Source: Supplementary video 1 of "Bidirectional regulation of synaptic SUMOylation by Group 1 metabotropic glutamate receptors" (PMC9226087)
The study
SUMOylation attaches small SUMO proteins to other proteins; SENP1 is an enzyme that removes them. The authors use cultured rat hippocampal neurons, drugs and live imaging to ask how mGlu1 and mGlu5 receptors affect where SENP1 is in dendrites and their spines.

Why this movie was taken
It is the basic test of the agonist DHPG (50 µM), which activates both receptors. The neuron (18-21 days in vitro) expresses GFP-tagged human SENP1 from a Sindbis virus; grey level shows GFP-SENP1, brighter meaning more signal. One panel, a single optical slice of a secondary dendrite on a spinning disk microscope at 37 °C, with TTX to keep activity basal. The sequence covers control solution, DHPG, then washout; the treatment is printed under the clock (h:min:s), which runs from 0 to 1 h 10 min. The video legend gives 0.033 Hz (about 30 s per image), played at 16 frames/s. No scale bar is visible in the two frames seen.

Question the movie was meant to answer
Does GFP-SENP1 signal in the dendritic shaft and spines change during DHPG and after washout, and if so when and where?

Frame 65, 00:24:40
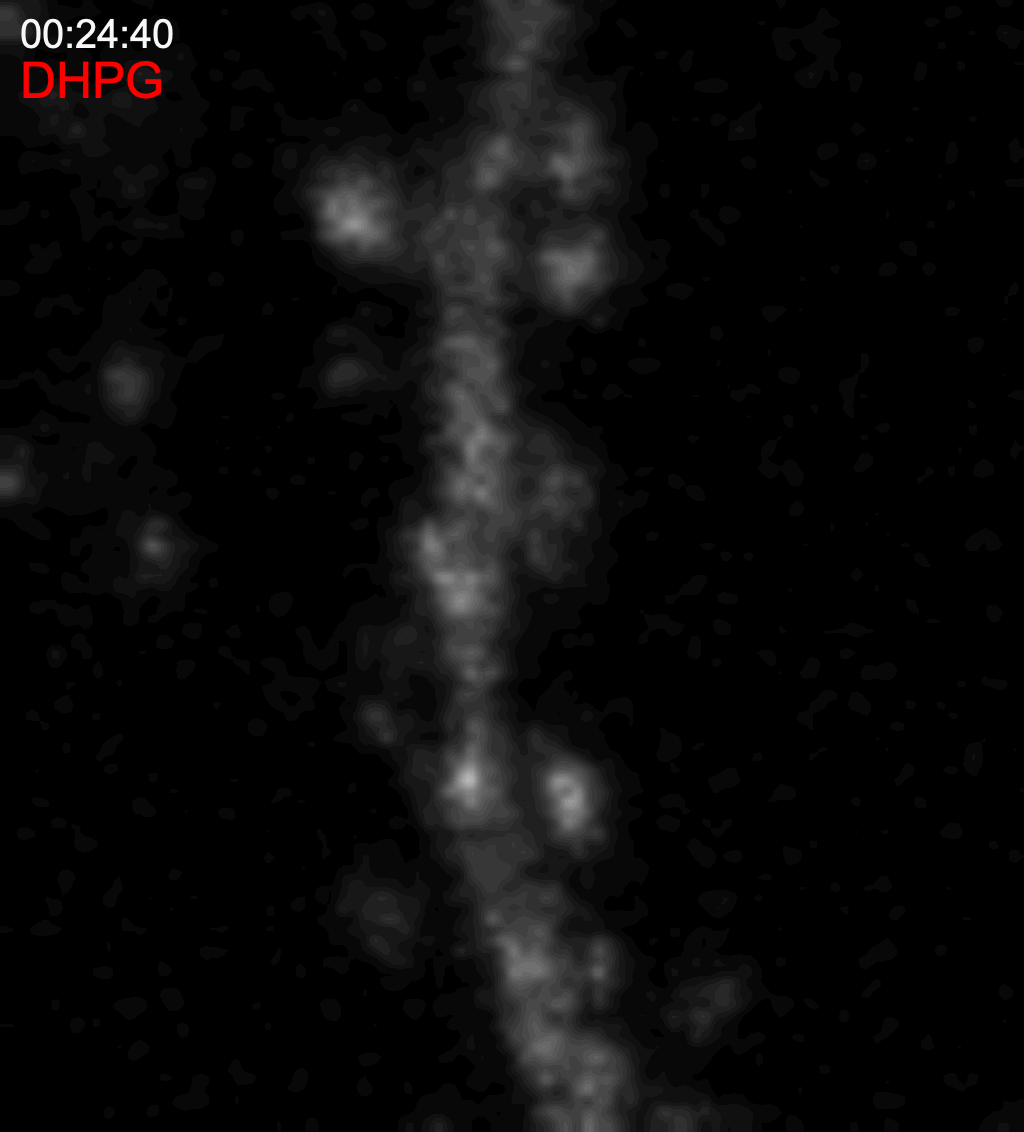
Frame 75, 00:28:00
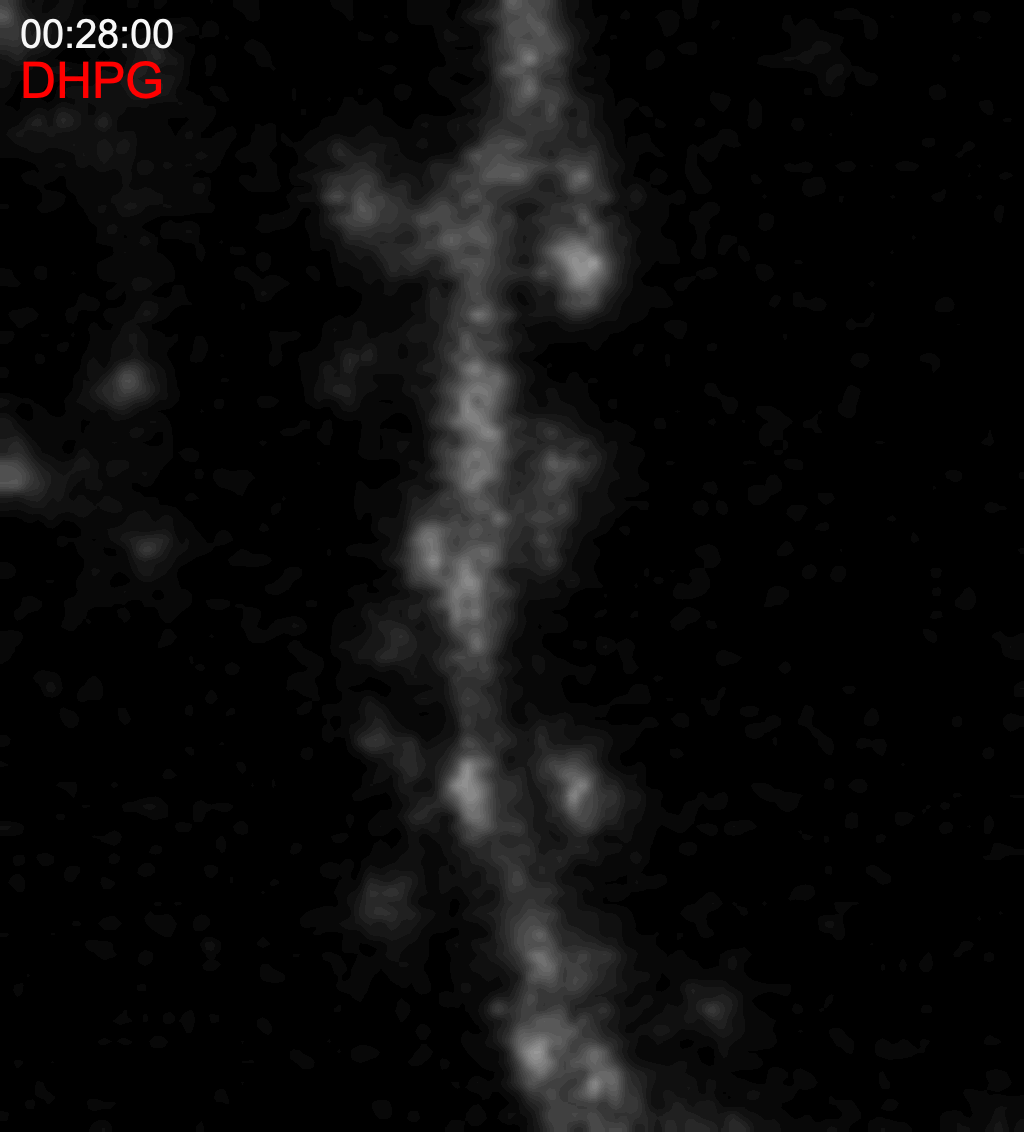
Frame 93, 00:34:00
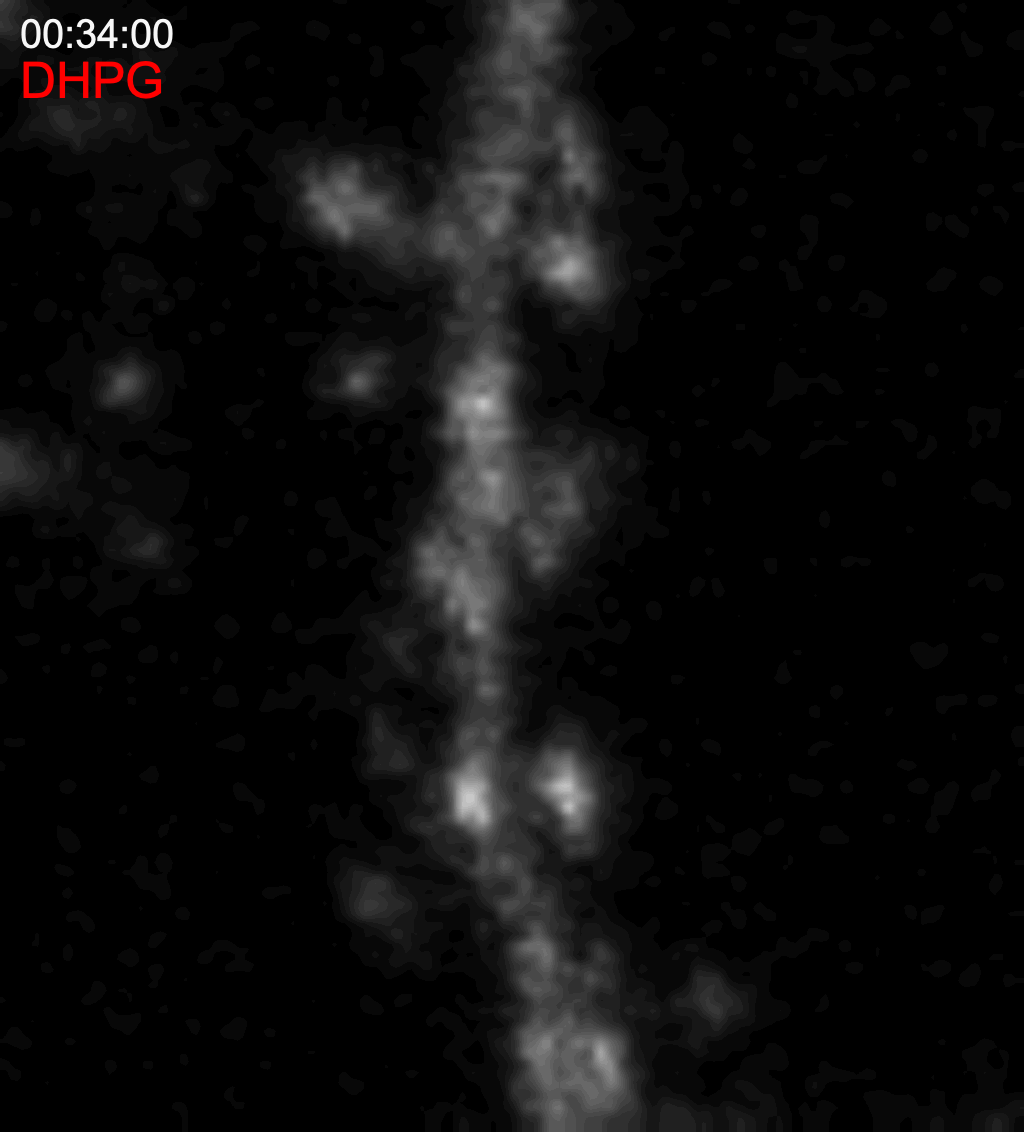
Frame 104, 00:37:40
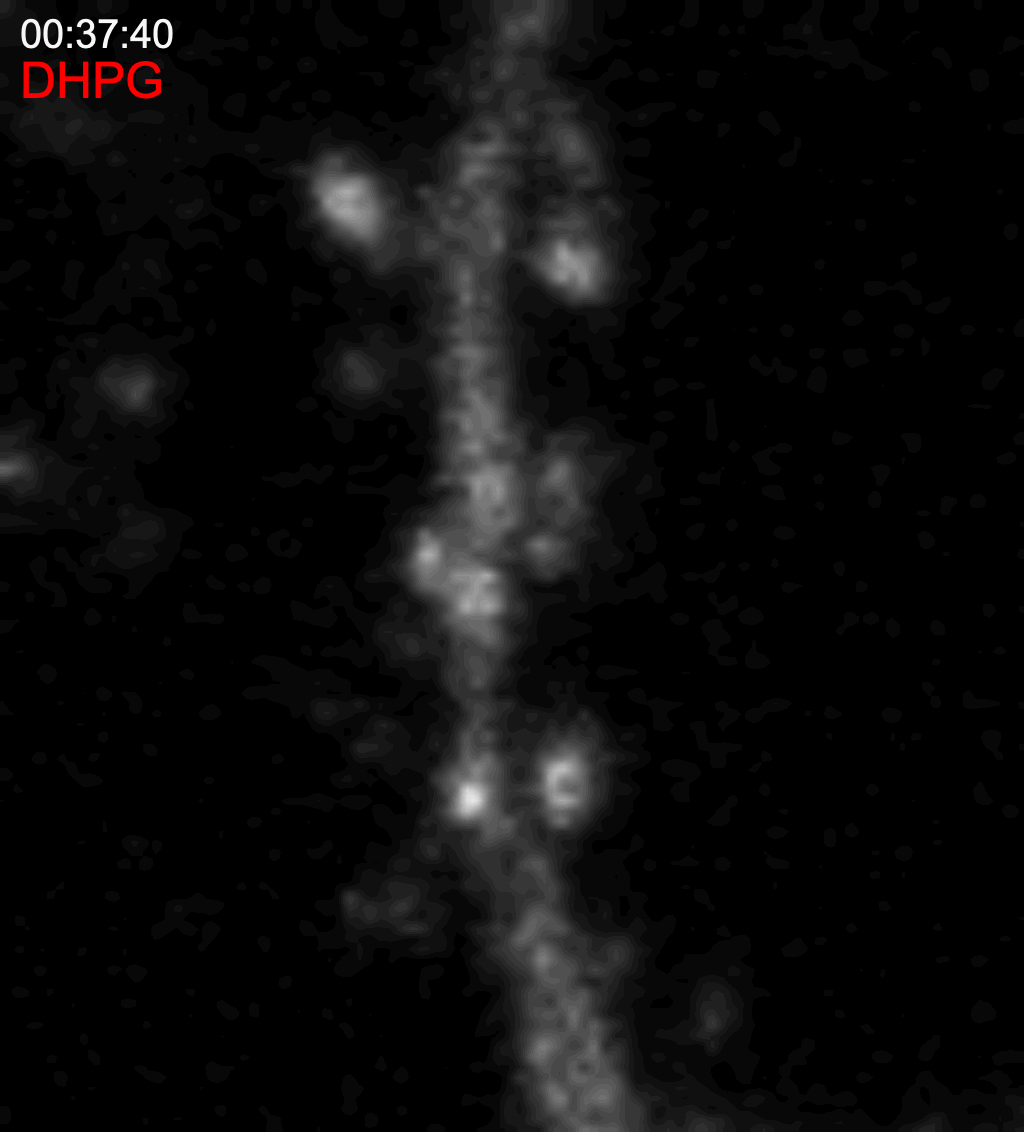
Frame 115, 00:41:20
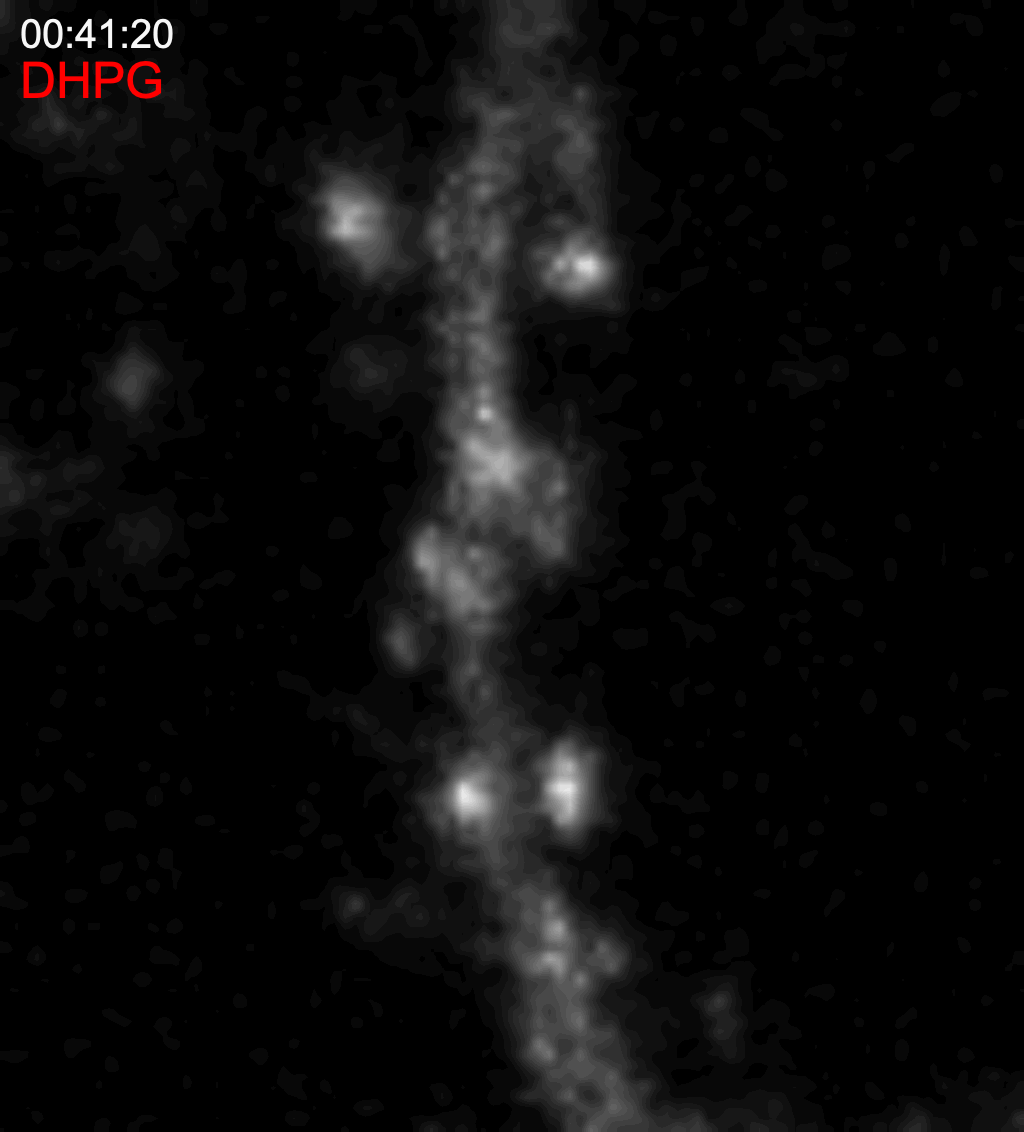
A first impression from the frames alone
This spine toggles between a dim, neck-joined state and a bright, compact state, then stays in the bright one. Seen: the head brightens and compacts at 24:20-26:40, is diffuse with an evident neck at 28:00 and 31:00, then rises stepwise from about 35:20. By 37:40 it is bright and round and its neck is barely visible. It stays that way for most of the remaining DHPG period and recovers after a brief dip at washout. Head and neck signals look roughly opposite: the neck is clearest when the head is dim. Established: free protein usually crosses a neck in seconds, but necks can restrict exchange. Inference: a transient capture that later becomes stable, or a neck that narrows and traps SENP1, would fit better than a smooth rise in binding. The head could instead have tilted, bringing it into the slice while the neck left it, though the nearby upper shaft does not fade when the jump occurs.

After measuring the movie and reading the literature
Flickering spine brightness probably reflects movement through focus
One dendritic spine dims twice and rebrightens before settling at a higher level of the tagged enzyme SENP1, but its neck does not switch in the opposite sense, and the nearby dendrite changes its outline as the spine settles, so movement or reshaping within one focal slice is more likely than a gate in the neck, though this could not be tested directly.

The decisive tests (volume filler, z-stacks, exchange through the neck) cannot be run on these files. What follows concerns one spine with two dips; the cause is inferred.

Seen. Under DHPG the upper-left head goes from 66 grey levels to 97 (frames 64-73), 68 (75-77), 88, 67 (83-86), then climbs through 100 to about 140. Both dips are about 30% deep and visible by eye. The first reader saw a real change in the slice.

Its description as a toggle holds less well. The trace visits many levels. The neck does not oppose the head in either dip: it is slightly higher at the first and falls with the head at the second. Their correlation over frames 60-102 is weakly positive, and an injected 20-30% neck loss would have been seen, though a 10% loss would not. The valley measure turns negative only when the later decline is included, and by then the shaft is dimming too.

The reader argued that the nearby shaft stays constant. It does not: at frame 93 the upper shaft widens from 58 to 81 pixels and then loses half its peak by frames 126-156. The head's lasting steps follow at 94 and 103, as it turns from elongated to round. Within the toggle the upper shaft is slightly narrower whenever the head is dim, and the mid shaft varies oppositely. A dendrite tilting or reshaping in one thin slice would give this.

Several measurements weaken that reading. The upper-shaft link is significant only for frames 55-92. Spines being wider when dim is general, in 10 of 11 spines, so it is no sign of focus here. Shaft-head opposition could also be real transfer, and a fifth of the integrated signal does go at each dip. I put movement or reshaping on top of true accumulation at about 60%, real capture and release at about 30%, and neck gating at about 4%.

Elsewhere, dips of 21-27% occur in 4 of 4 spines of video 2 and 0 of 4 in video 3, so modest flicker is ordinary in some recordings. The paper reports the slow accumulation as a population mean, and Fig. 1a shows this dendrite, but Figs. 1-3 and Supplementary Fig. 1 give no single-spine trace. Time-varying neck coupling and mGlu5-driven trapping of a SUMO enzyme are already published ideas. What remains is one spine's uneven time course and a caution about single-slice traces.

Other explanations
1. Real capture, release and recapture of SENP1 in the head, neck unchanged: about 30%. For: dips last several frames (lag-1 correlation 0.49), integrated signal falls 20%, the head gain is large (521k to 880k), and published exit-rate changes exist. Against: the upper shaft changes outline at the lasting rise and head shape changes with it.
2. Neck narrowing or gating traps SENP1: about 4%. For: valley/head ratio falls to about 0.2 after frame 103, and neck coupling is known to vary. Against: 0 of 2 dips show head-neck opposition; later neck dimming tracks the shaft (r = 0.79); neck brightness is not permeability; gating alone would not concentrate a diffusing protein. A neck change of about 10% or less is not excluded.
3. Noise, lamp or display scaling: about 6%. Dips of 20-27% occur in 6 of the 10 other spines measured, so one such dip is ordinary, but UL's 31% dip at frame 84 is the largest outside washout. The toggle is not shared by the whole field (r = -0.07). The washout dip is general.

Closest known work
Nearest opened paper: PMC9226087 (the source, opened in passages and figures). Same dendrite, drug and accumulation. Left as new: only an unexplained, single-spine, non-smooth time course (1 spine). Its text cites ref. 16 (not opened): type 1 mGluRs lower SENP1 exit from spines.
PMC4585026 (opened in passages): mGlu5-driven transient trapping of Dendra2-Ubc9 measured by photoconversion; same capture idea, other enzyme, direct exit measurement.
PMC4255500 (review, opened in passages): reports Bloodgood and Sabatini 2005 (original not opened), time-varying cytoplasmic coupling of single spines; same gating idea, exchange actually measured.
PMC4262254 (opened in passages): septin neck barrier slows membrane proteins, not soluble mRFP (half-time about 1 s).
PMC4019874 (abstract seen in search only): spine morphology correlates with diffusive properties.

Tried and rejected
Frame duplication, in-plane drift, saturation: rejected for this span. Two-state mixture: little support. Head-neck anticorrelation by box, ratio and valley, with injected controls: absent in the toggle. Whole-field brightness: rejected for the toggle, accepted for the washout dip as a general disturbance. Head widening as a focus signature: dropped, because 10 of 11 spines show it. Upper-shaft width as a toggle marker: supportive for 55-92 only. One script ran out of memory on video 3 and was rerun in a check.

